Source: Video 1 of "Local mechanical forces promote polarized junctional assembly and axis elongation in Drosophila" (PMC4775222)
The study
The authors film the germband, a single-layered epithelium of the living Drosophila embryo, while the head-to-tail (anterior-posterior) axis elongates. They use image analysis, drug injection and laser irradiation to ask what role mechanical forces play in how contacts between cells are remodelled.

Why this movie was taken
It is the introductory example of cell behaviour in this tissue, with no drug or laser treatment mentioned. Germband cells express Resille:GFP, which marks cell outlines (shown in greyscale, bright on dark). Single panel; anterior is left and dorsal is up. Spinning disk confocal stacks (8-10 slices, 0.3 µm steps) were acquired every 10 s; the printed clock (min:s) runs from 00:00 to 08:10 over 50 frames. A white arrow is present in the first frame; the caption does not explain it. No scale bar is given for the movie.

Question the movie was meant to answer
Do the shapes, contacts and relative positions of neighbouring germband cells change during axis elongation, and if so, how, where and in what orientation?

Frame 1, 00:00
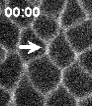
The germband is a single-layered epithelium whose cells stay joined by adherens junctions while they exchange neighbours, so the tissue can narrow dorsal to ventral and lengthen head to tail without tearing. From other work, pair-rule patterning and Toll-family receptors give each cell a planar polarity: non-muscle myosin II is enriched on contacts running dorsal-ventral, between anterior and posterior neighbours, while Bazooka/Par-3 and E-cadherin are relatively enriched on the other contacts. Actomyosin tension shortens the former until vertices merge, and new contacts then grow along the anterior-posterior axis. The study asks how force governs this remodelling; this untreated movie shows the behaviour itself. Resille:GFP reports cell outlines, so myosin and tension cannot be read from it.

At this moment the cells form a closed sheet of polygons, most of their corners shared by three cells. In the centre, an anterior and a posterior cell still touch through a short, roughly dorsal-ventral contact, at the tip of the arrow, and it keeps a dorsal cell and a ventral cell apart. Its length and orientation make it a good candidate for shrinkage, and it may already be contracting, but one frame cannot show that. Several longer, oblique contacts surround this four-cell group.

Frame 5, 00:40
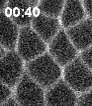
The anterior and posterior cells in the centre are losing their shared contact. Over 40 s this dorsal-ventral junction shortens by about 40%, and the dorsal and ventral cells' facing tips approach each other from both ends. A short link still remains, so the four cells have almost met at one point but have not clearly exchanged neighbours. This supports the earlier guess that the contact was a candidate for shrinkage.

The long oblique contacts around the group persist, but the loss is not confined to this junction. The ventral cell's posterior contact, also dorsal-ventral, shortens by about a quarter, and a short dorsal-ventral contact at the central posterior cell's posterior corner shrinks almost to a point. Contacts that share this orientation therefore shrink together while the cells themselves do not. Probably, myosin II pulls along these junctions while E-cadherin and membrane are removed as they shorten, keeping the cells sealed together; Resille:GFP shows only the outcome. Pulling by neighbouring cells or their medial actomyosin could also contribute.

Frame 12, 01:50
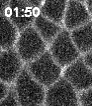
The four central cells now meet at what looks like one point. The anterior-posterior contact lost its last short link unevenly: the cells first meet by about 01:20 to 01:30, and the junction then wavers near that point, so by 01:50 the outlines cross as an X. No lasting contact between the dorsal and ventral cells is resolved yet; a very short residual junction would be hidden in the blur. Probably, the last membrane and E-cadherin must be cleared while adhesion keeps the vertex sealed.

Remodelling is not confined to this group. The dorsal cell's outline area falls by about a sixth, and its dorsal-ventral contact with the cell on its posterior-dorsal side shrinks to an apparent point by 01:50, bringing a second set of four cells together. Myosin-driven contraction could explain this, though deformation by neighbours is also possible. The ventral cell's posterior contact has tilted and lost roughly half of its 00:40 length, and the central anterior cell's anterior contact has shortened by about a third. At the central posterior cell's posterior corner, where a dorsal-ventral contact has closed, its two posterior neighbours begin to touch. Neighbouring junctions therefore remodel at different rates.

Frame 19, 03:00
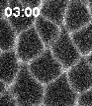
The central group is beginning to exchange neighbours. For about another half minute the four cells still share what looks like one vertex. From about 02:40 their corners start to separate, though not steadily, and by 03:00 a short link along the anterior-posterior axis holds the anterior and posterior cells apart. The dorsal and ventral cells now appear to touch across it. The link is barely longer than the outline is wide, so the new contact is only just established. Probably, adhesion and membrane are being added there while neighbouring cells pull the vertices apart; Resille:GFP cannot show which dominates.

The dorsal cell's posterior corner has exchanged neighbours slightly ahead of the centre. Its closed contact opens from about 02:10, and a short oblique contact now joins the central posterior cell to the cell dorsal to it. The ventral cell's posterior contact, which had been lagging, has shrunk to an apparent point, bringing another four cells together. At the ventral cell's anterior corner, a crowded vertex has opened into a roughly anterior-posterior contact between the central anterior cell and the cell ventral to it. Adjacent junctions are therefore at different stages of the same process.

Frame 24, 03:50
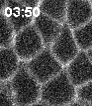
The new contact between the dorsal and ventral cells is holding but growing haltingly. It almost closes back to a point around 03:20, then reopens, and by 03:50 it is only slightly longer than at 03:00, so the anterior and posterior cells stay separated. Such stop-and-go growth would fit pulsed pulling by the neighbouring cells' medial actomyosin, a process known from other work, but Resille:GFP cannot show it, and part of the wavering is outline blur.

At the ventral cell's posterior corner, four cells still meet at what looks like one vertex after another 50 s, with at most a first hint of a gap. Collapsing a contact therefore does not immediately produce a new one; probably a separate step must pull the vertex apart.

At the dorsal cell's posterior corner, the young oblique contact between the central posterior cell and the cell dorsal to it lengthens until about 03:30, then shortens again by roughly a third as its two vertices draw together. It does not clearly close, so the exchange there holds but is not yet secure. The dorsal cell meanwhile expands back to about its starting outline area after its earlier reduction, a fluctuation that would fit the pulsed apical contractions known in this tissue.

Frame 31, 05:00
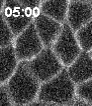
The germband cells keep shrinking dorsal-ventral contacts on both sides of the original four-cell group, while the exchange at its centre progresses only slowly. The central anterior cell's contact with its anterior neighbour loses about a third or more of its length as its dorsal end slides ventrally. The central posterior cell's contact with its posterior neighbour also shortens, by about a fifth to a quarter. Their shared orientation fits polarised myosin contraction, although pulling from neighbouring cells is also possible.

Where the posterior contact retreats, the central posterior cell's oblique contact with the posterior-dorsal cell visibly lengthens, so loss on one contact is paired with gain on the next. In other germband movies the same pairing reflects vertices sliding along cell outlines (PMC6037471).

At the ventral cell's posterior corner the shared vertex has resolved: from about 04:10 a short, roughly anterior-posterior contact separates the ventral cell from its former posterior neighbour and joins the central posterior cell to the cell ventral to it. It then stays short and wavers. The dorsal-ventral pair's contact also gains only modestly in 70 s, and the oblique contact at the dorsal cell's posterior corner shows no sustained growth. Growth is evidently not automatic once a contact exists.

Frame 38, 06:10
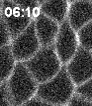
The exchange at the centre now gathers pace: the dorsal and ventral cells extend their shared contact fairly steadily, reaching about 1.6 times its 05:00 length. Both ends move apart as the anterior and posterior cells draw back, leaving the new junction somewhat oblique to the head-to-tail axis. The central posterior cell also narrows by about 15% along that axis, and its pointed anterior corner blunts, while its outline area changes little. Contraction of its medial actomyosin could pull the vertex back, but pulling by posterior neighbours or compression would look similar; Resille:GFP cannot separate these.

At the dorsal cell's posterior corner, the central posterior cell's oblique contact with the cell dorsal to it also lengthens by roughly half. At the ventral cell's posterior corner, the young contact persists but gains no clear length, so growth is not synchronised between sites.

The central posterior cell's posterior contact shortens further, by about a third, while the two posterior neighbours that met beyond its posterior-ventral end keep extending their own contact. The central anterior cell's contact with its anterior neighbour, now confined to its anterior-dorsal corner, collapses toward a blurred point.

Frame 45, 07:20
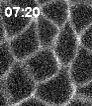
The germband cells now consolidate the exchange at the ventral cell's posterior corner. The short contact there leaves its plateau after 06:10 and lengthens by about 60%, mostly before 06:50. The central posterior cell and the cell ventral to it share a contact almost parallel to the head-to-tail axis, keeping the ventral cell apart from its former posterior neighbour. Probably the new junction is being stabilised by adhesion while flanking cells pull its ends apart.

At the centre, the dorsal-ventral cell pair reorients its contact rather than extending it further: the posterior end slides ventrally, bringing the oblique junction nearly into line with the axis without clear net growth. Local imbalance of pulling could rotate it this way.

The central posterior cell's posterior contact shrinks by perhaps half, making it a candidate for another exchange. The central anterior cell's anterior-dorsal corner remains a blurred meeting point, with no resolved new contact, again suggesting that collapse and resolution are separable.

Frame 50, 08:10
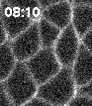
The germband cells hold the exchanges they have made while another group of four comes together. The central posterior cell's contact with its posterior neighbour, earlier a candidate for exchange, shrinks almost to a point. By 08:00 to 08:10 the outlines there cross as an X, with no new contact resolved. Polarised myosin contraction is a likely cause, but Resille:GFP cannot show it.

The contacts gained at the centre and at the dorsal cell's posterior corner persist without clear net growth, and the one at the ventral cell's posterior corner ends only slightly longer. The original neighbours stay apart, so these exchanges last at least to the end of the movie.

The central anterior cell and its anterior neighbour, whose contact had collapsed, now separate. From about 07:30 their shared vertex opens, and a short, somewhat oblique contact forms between the cells dorsal and ventral to it. At the central anterior cell's dorsal tip, a different meeting point broadens along the head-to-tail axis in the last frame; one frame beside the clock cannot establish a new contact. Over eight minutes, then, dorsal-ventral contacts were lost and contacts nearer the anterior-posterior axis gained, asynchronously, within a closed sheet.

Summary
The germband epithelium remodels by neighbour exchange: cells shrink contacts running dorsal-ventral, meet at a point, then build contacts nearer the head-to-tail axis, within a closed sheet. From other work, polarised myosin II probably drives the shrinkage; Resille:GFP shows only outlines. The central anterior and posterior cells share a short dorsal-ventral contact at 00:00, shorten it by about 40% by 00:40 and meet the dorsal and ventral cells at an apparent point from about 01:20–01:50. A dorsal-ventral pair contact appears by 03:00, wavers and grows slowly through 05:00, reaches about 1.6 times that length by 06:10, then turns toward the axis by 07:20. Other exchanges run alongside. At the dorsal cell's posterior corner, a contact closes by 01:50 and an oblique one replaces it by 03:00. At the ventral cell's posterior corner, a contact collapses by 03:00, its replacement opens around 04:10, stays short, and lengthens after 06:10. Behind the central posterior cell, two posterior neighbours gain a contact from about 01:40. By 08:10 the central anterior cell's anterior contact has begun to be replaced and the central posterior cell's posterior contact has shrunk to an unresolved point. Completed exchanges persist, so this tissue changes neighbours asynchronously rather than all at once.

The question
Yes, shapes, contacts and relative positions all change. At the centre, 00:00 shows anterior and posterior cells touching, 01:50 four cells meeting, and 03:50, 06:10 and 08:10 the dorsal and ventral cells touching instead. The exchange at the ventral cell's posterior corner is followed from its shrinking contact at 01:50 to its new one at 05:00 and 08:10. Lost contacts ran roughly dorsal-ventral, mostly within 20 degrees of that direction; gained ones ranged from nearly parallel to the anterior-posterior axis (centre, ventral cell's corners) to clearly oblique (dorsal cell's posterior corner). Cells also deform: the central posterior cell narrows along that axis by about 15% between 05:00 and 06:10. The movie answers how, where and in which orientation clearly for this small group. It does not measure elongation of the germband or identify the forces.

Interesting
First, four-cell meeting points persist before resolving: about one to one and a half minutes at the centre and at the ventral cell's posterior corner, where the new contact then stays short for two more minutes, but less than a minute at the dorsal cell's posterior corner. Contact assembly and its later growth may need separate triggers. I am fairly confident of the delays, less of their exact length given outline blur. Many exchanges could be timed with E-cadherin and myosin reporters, cutting medial actomyosin beside stalled vertices.

Second, the central contact grows fastest between 05:00 and 06:10, as the posterior cell narrows and its anterior corner blunts. That cell's medial contraction may pull the vertex, but its outline area falls only slightly and this is one correlation. Imaging medial myosin, then blocking or activating it optogenetically in that cell, would test it.

Third, shrinking contacts brighten well above neighbouring outlines: the central posterior cell's posterior contact becomes clearly brighter while still long enough to measure away from its ends. New contacts instead settle to about the brightness of ordinary neighbouring outlines. Membrane or Resille may concentrate during shrinkage and be redistributed during growth. Confidence is moderate for the brightening and low for its cause, because junction tilt, focus and crowding at short contacts also matter; quantitative stacks with a membrane marker and FRAP would help.

